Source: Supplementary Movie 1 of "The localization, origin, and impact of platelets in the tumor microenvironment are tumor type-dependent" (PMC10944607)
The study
The authors compare where platelets are found, and what they do, in two mouse tumors with different microenvironments, AT-3 mammary tumors and B16F1 melanoma, using intravital imaging, tissue staining and platelet depletion.

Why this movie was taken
It is part of the basic description of platelets in the tumor circulation of living mice. A wild-type mouse carrying an AT-3 tumor (cells injected under the dorsal skin 5 to 7 days before the chamber was fitted) is viewed through a dorsal skinfold chamber. Green is intravenously injected FITC-dextran (2000 kDa), which marks the blood-filled vessel space. Red is a fluorescent antibody to GPIX, a platelet surface protein. Single panel, two-colour overlay. The printed clock runs from 0.00 to 7.40 s over 148 frames (about 0.05 s per frame). Scale bar 100 µm. Movies 1 to 3 show this preparation at different magnifications.

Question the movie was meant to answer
Where are platelets in the vessels of a living tumor, and how do they behave there over time?

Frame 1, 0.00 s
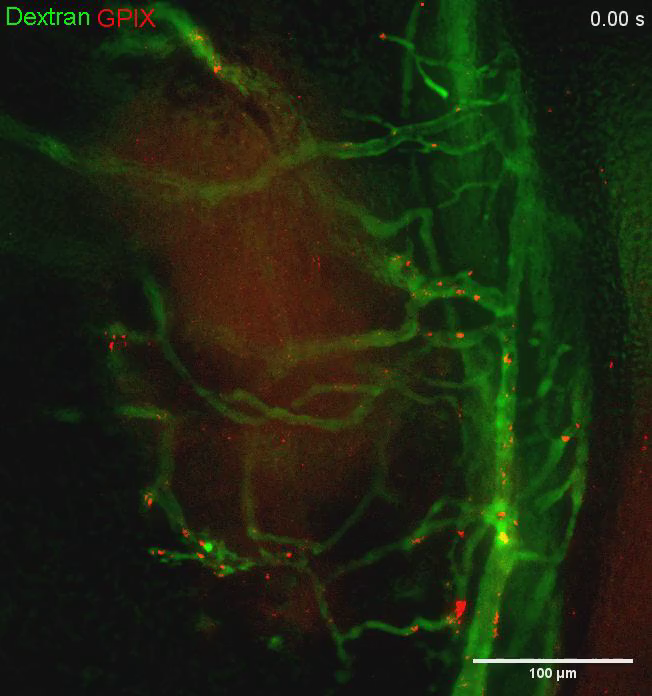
The AT-3 mammary tumor draws its blood from a living, perfused network, in which wide vessels connect to narrow, winding branches that loop and join through the tissue. The 2000 kDa dextran is too large to cross an intact vessel wall easily, so it marks plasma; here it mostly outlines the vessels, with no obvious plume of leakage, though one frame cannot exclude slow leak. Platelets carry GPIX, part of the GPIb-IX-V complex that binds von Willebrand factor. In healthy vessels they normally circulate singly, and they stick when the endothelium is activated or damaged, or flow is disturbed. The movie tests whether tumor platelets pass through or stay.

At the start, GPIX-positive platelets are unevenly distributed: many lie along the narrow bright vessel of the main trunk and at its junctions, others in the branches at the tumor's far side, while several central branches hold few. Most spots are small, but one patch beside the trunk spans roughly 10 µm, several times a mouse platelet's width, so it is probably an aggregate. Compact spots suggest slow or attached platelets, since fast ones would smear or be missed, but only later frames can show this. The diffuse haze over the tissue is probably background rather than platelets.

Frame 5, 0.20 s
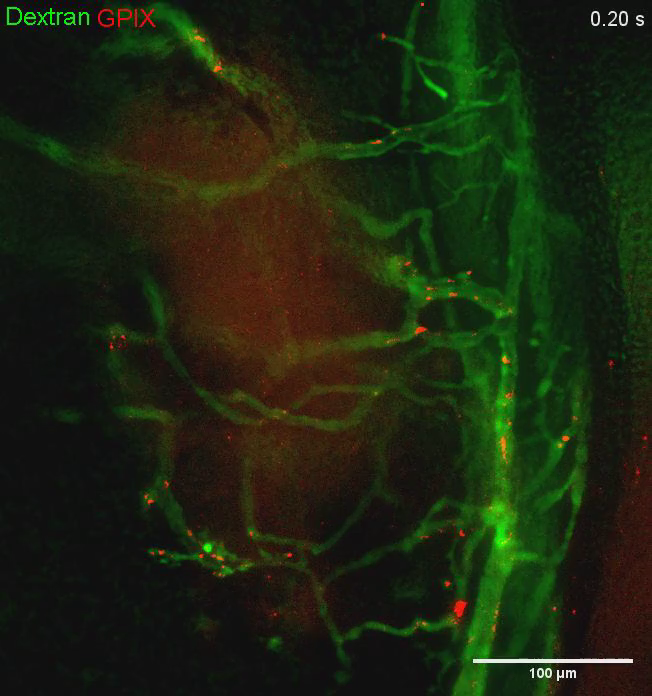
Flow carries part of the platelet population through the AT-3 network while other platelets stay in place. In the branch joining the looped vessels, a GPIX-positive cluster appears to move roughly 25 µm toward the trunk between 0.05 and 0.20 s, about 160 µm/s if it is the same cluster throughout. Its size suggests several platelets travelling together, though close neighbours could merge optically. Compact shape alone therefore does not show attachment, which qualifies my first note.

The large patch beside the trunk keeps its place and size, as do several spots in the far-side branches, which supports an adherent or trapped aggregate. In contrast, the bright accumulation in the trunk, just below the junction, is gone by 0.10 s, so it was probably passing through. A platelet spot appears at a bend in a central branch by 0.10 s and remains there, perhaps pausing briefly. Because 0.2 s is short, firm adhesion and local stasis remain hard to separate.

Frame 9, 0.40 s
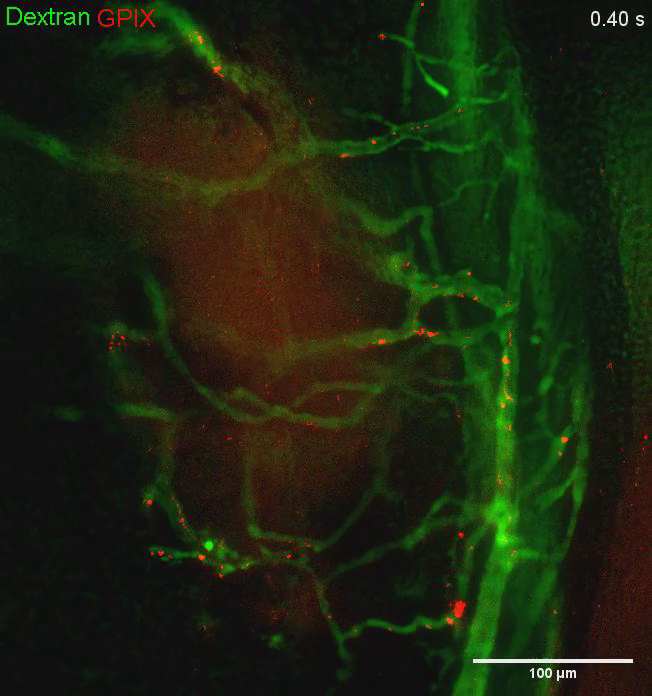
A travelling group of platelets is slowed where its branch meets the looped vessels, so AT-3 platelets are not simply either flowing or fixed. The GPIX-positive cluster I clocked at about 160 µm/s advances only about 5 to 10 µm over this 0.2 s, mostly at the start, then nearly stops. By 0.35 s a second spot lies directly behind it and a third is creeping up the same branch. A local drop in flow where streams meet would explain the queue, as would tethering to the wall, perhaps through GPIb-von Willebrand factor bonds; the frames cannot separate these.

In the trunk, one spot just below the junction holds its position while the spots around it rearrange from frame to frame. Moving neighbours make general stasis there unlikely, and retention at the wall more likely. The large patch also stays put, without clear growth. The spot at the central-branch bend is no longer evident, supporting only a brief pause.

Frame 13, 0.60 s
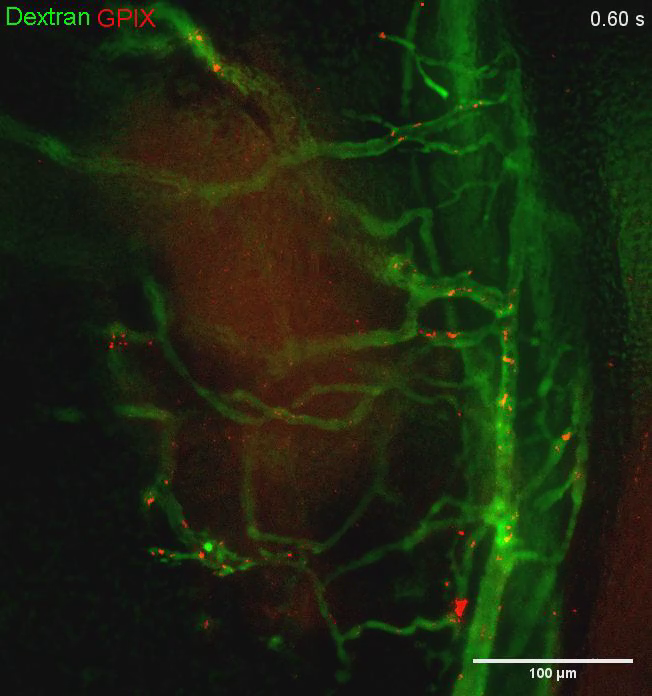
The AT-3 network now releases part of the stalled cluster and keeps the rest. On the lower limb of the vessel loop, the GPIX-positive cluster resolves into two spots. The leading one pulls away toward the trunk, covering about 10 µm in 0.15 s and speeding up. The trailing one barely moves, though its outline loosens by 0.60 s. My earlier "queue" was therefore at least partly a temporary hold. Blocked flow alone fits poorly, since one spot leaves while its neighbour stays; reversible wall tethering is a better guess, though slower flow near the wall could also contribute.

Platelet groups in the upper limb also travel toward the trunk, at roughly 120 µm/s if I have matched them correctly. Both limbs thus appear to feed the trunk, as venous tributaries would. The leading spots in the two limbs speed up together, which may reflect a shared pressure change.

In the trunk, the retained spot below the junction still holds against changing neighbours, and the large patch persists without clear growth.

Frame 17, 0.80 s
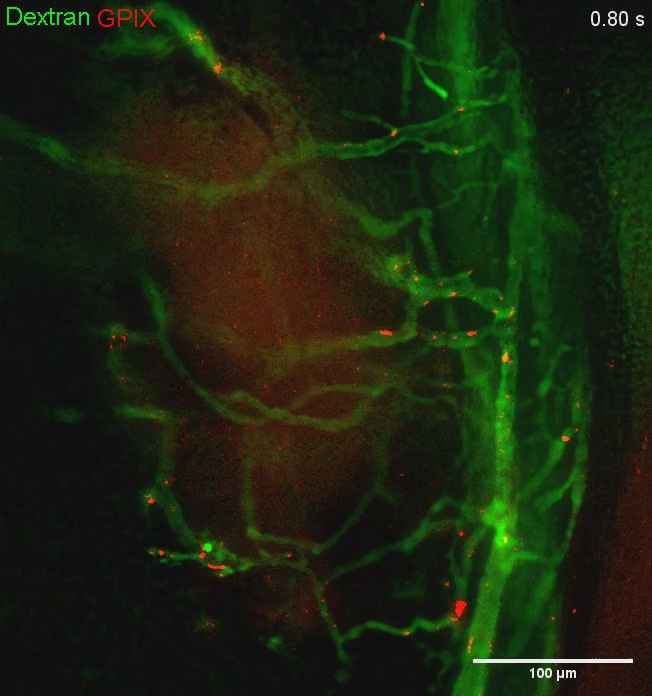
The branch feeding the lower limb of the loop delivers a second large GPIX-positive group, so platelet groups reach this route repeatedly. It is first faintly evident at 0.70 s and is about 8 µm long by 0.75 s. It travels toward the loop at very roughly 180 µm/s, then about 100 µm/s in the last step. Ahead of it, the released leading cluster advances about 12 µm toward the trunk in 0.2 s, or 60 µm/s, without stopping again. The new group slows while the leader does not, so a pressure change shared by all platelets explains this poorly. Local flow or wall contact fits better, though one step is thin evidence. The trailing spot I described as held is now only faint, small spots, and has probably broken up or left focus.

Flow is far slower in the winding branch that ends at the large patch: a platelet spot there creeps about 5 µm toward the patch in 0.2 s, near 25 µm/s. The patch itself shows no clear growth, so it sits at the end of a slow supply, which would give platelets time to stick.

In the trunk, platelets thin out along the stretch between its swollen junction and the loop while the retained spot nearer the loop stays, strengthening the case for wall retention.

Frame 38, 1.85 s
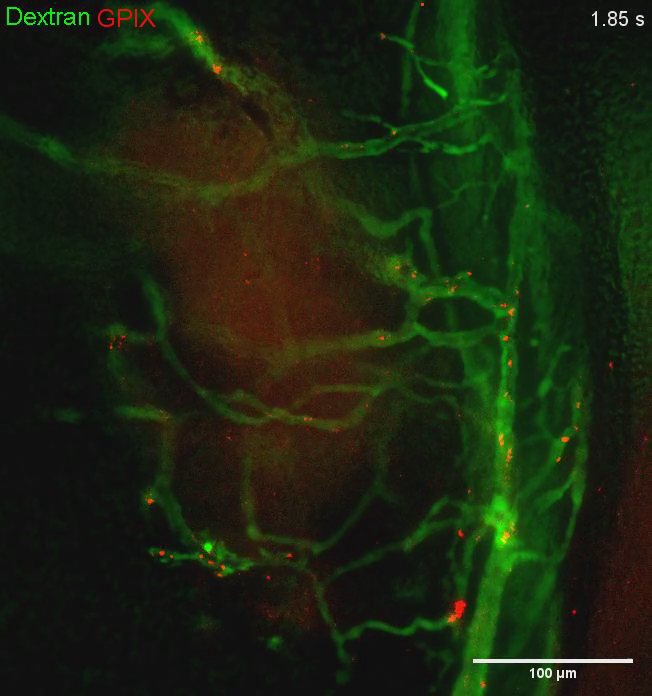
Platelets held at the wall begin to move while the AT-3 network keeps delivering others in groups. The bright trunk spot that kept its place near the loop slips free at about 1.3 s and travels some 12 µm toward the loop over 0.3 to 0.4 s, then stops again just short of where the lower limb joins. Its neighbours run the same way at about 100 µm/s, so the trunk stream feeds the loop end rather than draining it. A stop, slow shift and stop against faster neighbours suits reversible tethering, which in other vessels GPIb supports as translocation on von Willebrand factor [PMC4284388]; slow flow at the wall remains possible.

In the branch leading to the large patch, two platelet spots halt together from about 0.8 to 1.1 s and then creep on toward it. A shared halt points to a pause in that branch's flow rather than to separate tethers. The patch does not grow measurably.

The lower limb empties and refills, so its earlier stall left no lasting plug, and a long string of platelets crosses the upper limb at 1.15 to 1.30 s. The entrance of that limb starts to hold GPIX-positive platelets from about 0.75 s. From about 1.55 s the central branches carry a brief run toward the trunk side at roughly 170 to 190 µm/s. The spot across the trunk and two in the wide upper vessel stay throughout, favouring adhesion or trapping.

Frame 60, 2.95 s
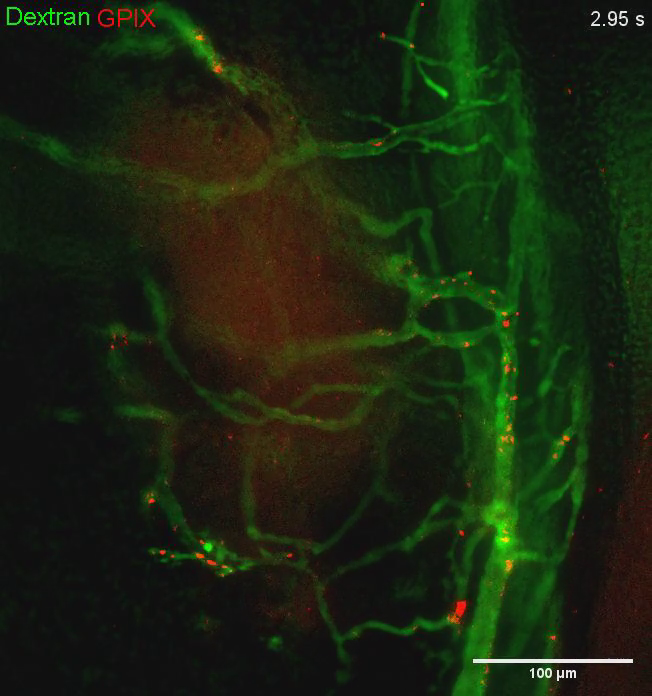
Blood flow keeps renewing the moving platelets in the AT-3 network, while most of the retained ones stay at the same sites. The lower limb of the loop, nearly clear at 1.85 s, holds another GPIX-positive group by 2.35 s. Its leading spot moves on along the limb at about 55 µm/s and is close to the trunk by 2.75 s, whereas a trailing spot lingers at mid-limb until about then. Both follow the same stream, so slow flow alone would not separate them; a slower lane along the wall, or brief tethering there, fits better.

The trunk spot that shifted toward the loop earlier keeps its new place beside the mouth of the lower limb until about 2.8 s, although it looks fainter later on. Moving from one hold to another without joining the fast stream makes wall contact more likely than chance slowing.

Beside the swollen trunk junction, one platelet spot stays throughout, while a neighbour about 10 µm away holds from 2.35 to 2.55 s and is gone by 2.65 s, so lasting and brief retention occur side by side. A spot in the branch leading to the large patch creeps on at only about 10 µm/s. The patch, the two upper-vessel spots and the one across the trunk persist, now for nearly 3 s. The patch shows no clear growth, and the platelets still streaming through the trunk argue against spreading occlusion there.

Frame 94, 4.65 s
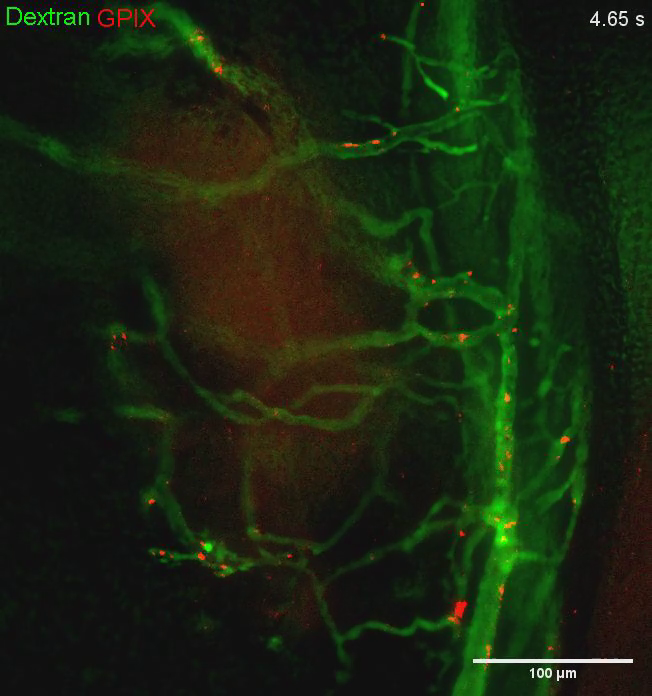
A platelet group leaves its hold at the entrance of the upper limb and crawls along it, a third behaviour between flowing and staying put. From about 3.8 to 4.6 s it advances only about 10 µm, near 11 µm/s, while other platelets in the same limb pass at 100 to 150 µm/s. So large a difference within one lumen suggests intermittent contact with the wall, though very slow flow close to the wall could also carry it. Part of the GPIX signal stays behind at the entrance, so the site both keeps and releases platelets.

At the fork where the feeding branch enters the loop, a platelet spot appears at 4.15, 4.25 and 4.35 s but is missing between, so successive arrivals fit better than one held platelet. A large cluster is there at 4.40 s and moves down the lower limb at roughly 80, then 140 µm/s.

Delivery stays uneven: platelets cross the central branches around 4.0 s, and the trunk between loop and junction thins from about 3.9 s to almost none by 4.45 s, then refills by 4.65 s. The large patch, the junction-side spot, the two upper-vessel spots, the one across the trunk and several far-side spots outlast this lull. Retention now exceeds 4 s for the patch, favouring adhesion or trapping, without clear growth.

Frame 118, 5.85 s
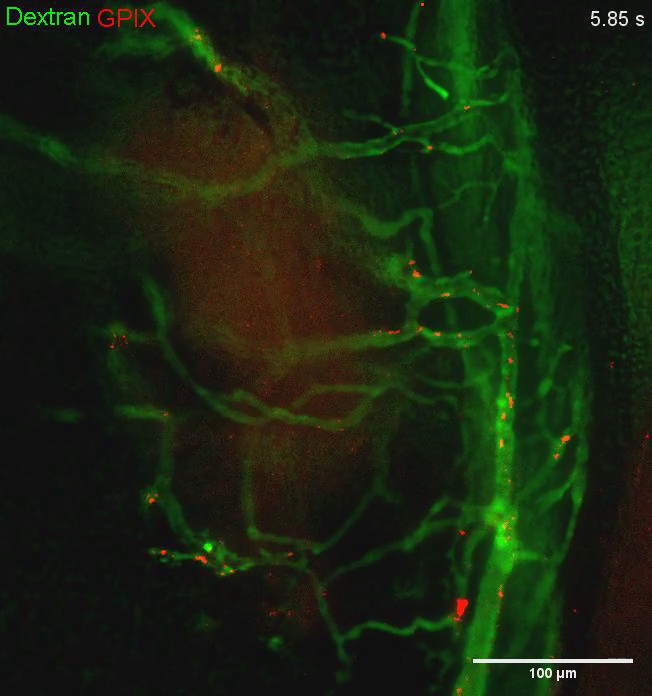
The upper limb of the AT-3 loop releases one slow platelet group and holds others more steadily. The group that had crawled from its entrance speeds up after 4.65 s, covers about 17 µm in 0.3 s and joins the passing platelets. Gaining speed in an unchanged vessel fits a platelet group letting go of the wall, although drifting into a faster lane would look the same. Another group at the entrance and a small spot at the limb's outer edge keep their places as platelets change position beside them, so the limb is not stagnant. From about 5.4 s a second spot just upstream of that entrance, occupied only on and off before, also becomes steady, so retention is being added here.

In the lower limb, the large cluster lingers at mid-limb until about 4.8 s and then moves off. Only a few small spots follow until about 5.55 s, when a new group enters from the fork and passes at about 70 µm/s without a clear stop; by 5.85 s platelets are strung from the feeding branch into the limb.

Platelets in the branch leading to the large patch still creep toward it at about 10 to 20 µm/s. The patch keeps its size while its branch-side extension weakens after about 5 s, so these arrivals do not add up to growth. The other long-held spots persist.

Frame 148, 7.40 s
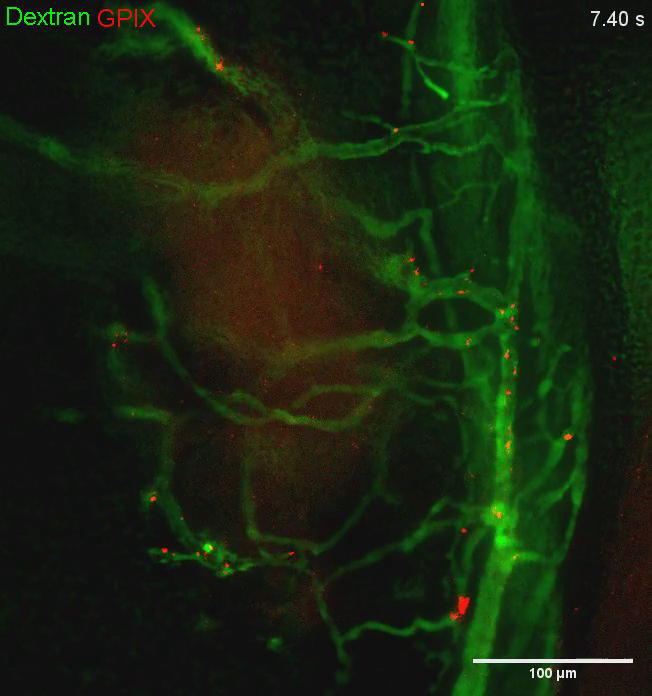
Flow keeps exchanging platelets in the AT-3 network to the end of the movie without dislodging most of the retained set. The central branches carry compact GPIX-positive groups at intervals between about 6.65 and 7.2 s, then almost none at 7.40 s, so delivery there is intermittent. New platelets reach the fork of the loop around 7.0 s and enter the lower limb. One spot at mid-limb keeps its place from 7.1 s to the end, close to where earlier groups lingered, while others move past; a repeated site suggests local slow flow or a sticky patch of wall.

At the upper limb's entrance both held groups stay bright, including the one that became steady after 5.4 s, so platelets caught during the movie can outlast nearly 2 s of passing flow.

At the swollen trunk junction, bright spots reappear at much the same places and linger for a few tenths of a second. Slow or recirculating flow where vessels meet could explain this, as could short-lived wall contact or platelets replacing one another.

The large patch, junction-side spot and upper-vessel spots remain, as do several far-side spots, while neighbours of the spot across the trunk come and go. The creeping platelets in the patch's branch come within a few micrometres of it by about 6.8 s. For the patch, over 7 s of retention favours adhesion or trapping; its late extension toward the branch is too brief to establish growth.

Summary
Plasma flow carries platelets through the looped AT-3 network in uneven bursts, while a smaller set stays at fixed sites and some shift slowly between the two states. Both limbs of the loop carry platelets toward the trunk, and the trunk's own stream runs toward the same meeting point at about 100 µm/s. The feeding and central branches run faster, at roughly 110 to 190 µm/s, and the lower limb more slowly, at 50 to 75 µm/s. Groups entering that limb therefore slow down, and some also linger briefly at mid-limb.

Two holds end in slow movement. A trunk spot held for 1.3 s shifts about 12 µm toward the loop and stops again until about 2.8 s. A group at the upper limb's entrance crawls at about 11 µm/s from 3.8 to 4.6 s, then speeds away. Reversible wall tethering would explain both, although slow flow beside the wall could contribute.

The large patch, its junction-side neighbour, the two upper-vessel spots and several far-side spots last the whole movie. New holds appear at the upper limb's entrance from about 0.75 s and again from 5.4 s. The branch leading to the patch moves platelets toward it at only about 10 to 35 µm/s. The patch does not grow, its branch-side extension varies and weakens after 5 s, and the trunk stays perfused.

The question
The movie answers the question partly. Most trunk and loop platelets pass, others occupy the same places at 0.00, 1.85, 4.65 and 7.40 s, and a few move in slow steps. Retained platelets favour side branches, junctions and apparent vessel ends.

Platelets lie mainly within or alongside dextran-filled vessels, but one optical view cannot establish whether retained ones are on the wall, in a side branch or outside the lumen. Seven seconds favours adhesion or trapping without proving either. In a closer AT-3 movie of the study, an aggregate stays at a vessel junction for almost ten minutes, so lasting retention occurs in this tumor. In the study's non-tumor movie, GPIX-positive spots also recur at the mouth of a side branch over about fifteen minutes, so finding platelets there is not specific to tumors. The magnifications and frame intervals differ too much to compare how often it happens.

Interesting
1. The large patch contains little dextran, while its extension overlaps a plasma-filled branch whose platelets creep toward it, and two of them halt together at 0.8 to 1.1 s. A partial plug would slow that branch and leave platelets time to stick, but a branch that was slow first could equally have produced the patch. I am sure of the slow approach and the poor overlap, but unsure which came first. Three-dimensional imaging with CD31, fibrin and P-selectin labels, over minutes, would test this.

2. Several retained far-side platelets cluster near apparent vessel ends and beside a compact dextran focus that persists throughout. The ends may be sprouts, since another AT-3 movie of the study shows platelets staying in a blunt, PECAM-1-lined sprout. Stagnant plasma, local leakage or dextran uptake by a phagocyte could explain the focus; a link with platelets is speculative. Depth stacks, a second tracer pulse and a macrophage label would separate these possibilities.

3. Platelets reach the loop and central branches in bursts. Tissue motion recurs about every 0.75 s, which suits breathing, but platelet numbers in the trunk and loop do not follow that rhythm. Uneven partitioning of blood cells at forks, changing upstream resistance or release from temporary holds could pace them instead. Labelled red cells with respiratory and cardiac recording would help, and GPIb blockade would show whether the slow crawl depends on tethering.

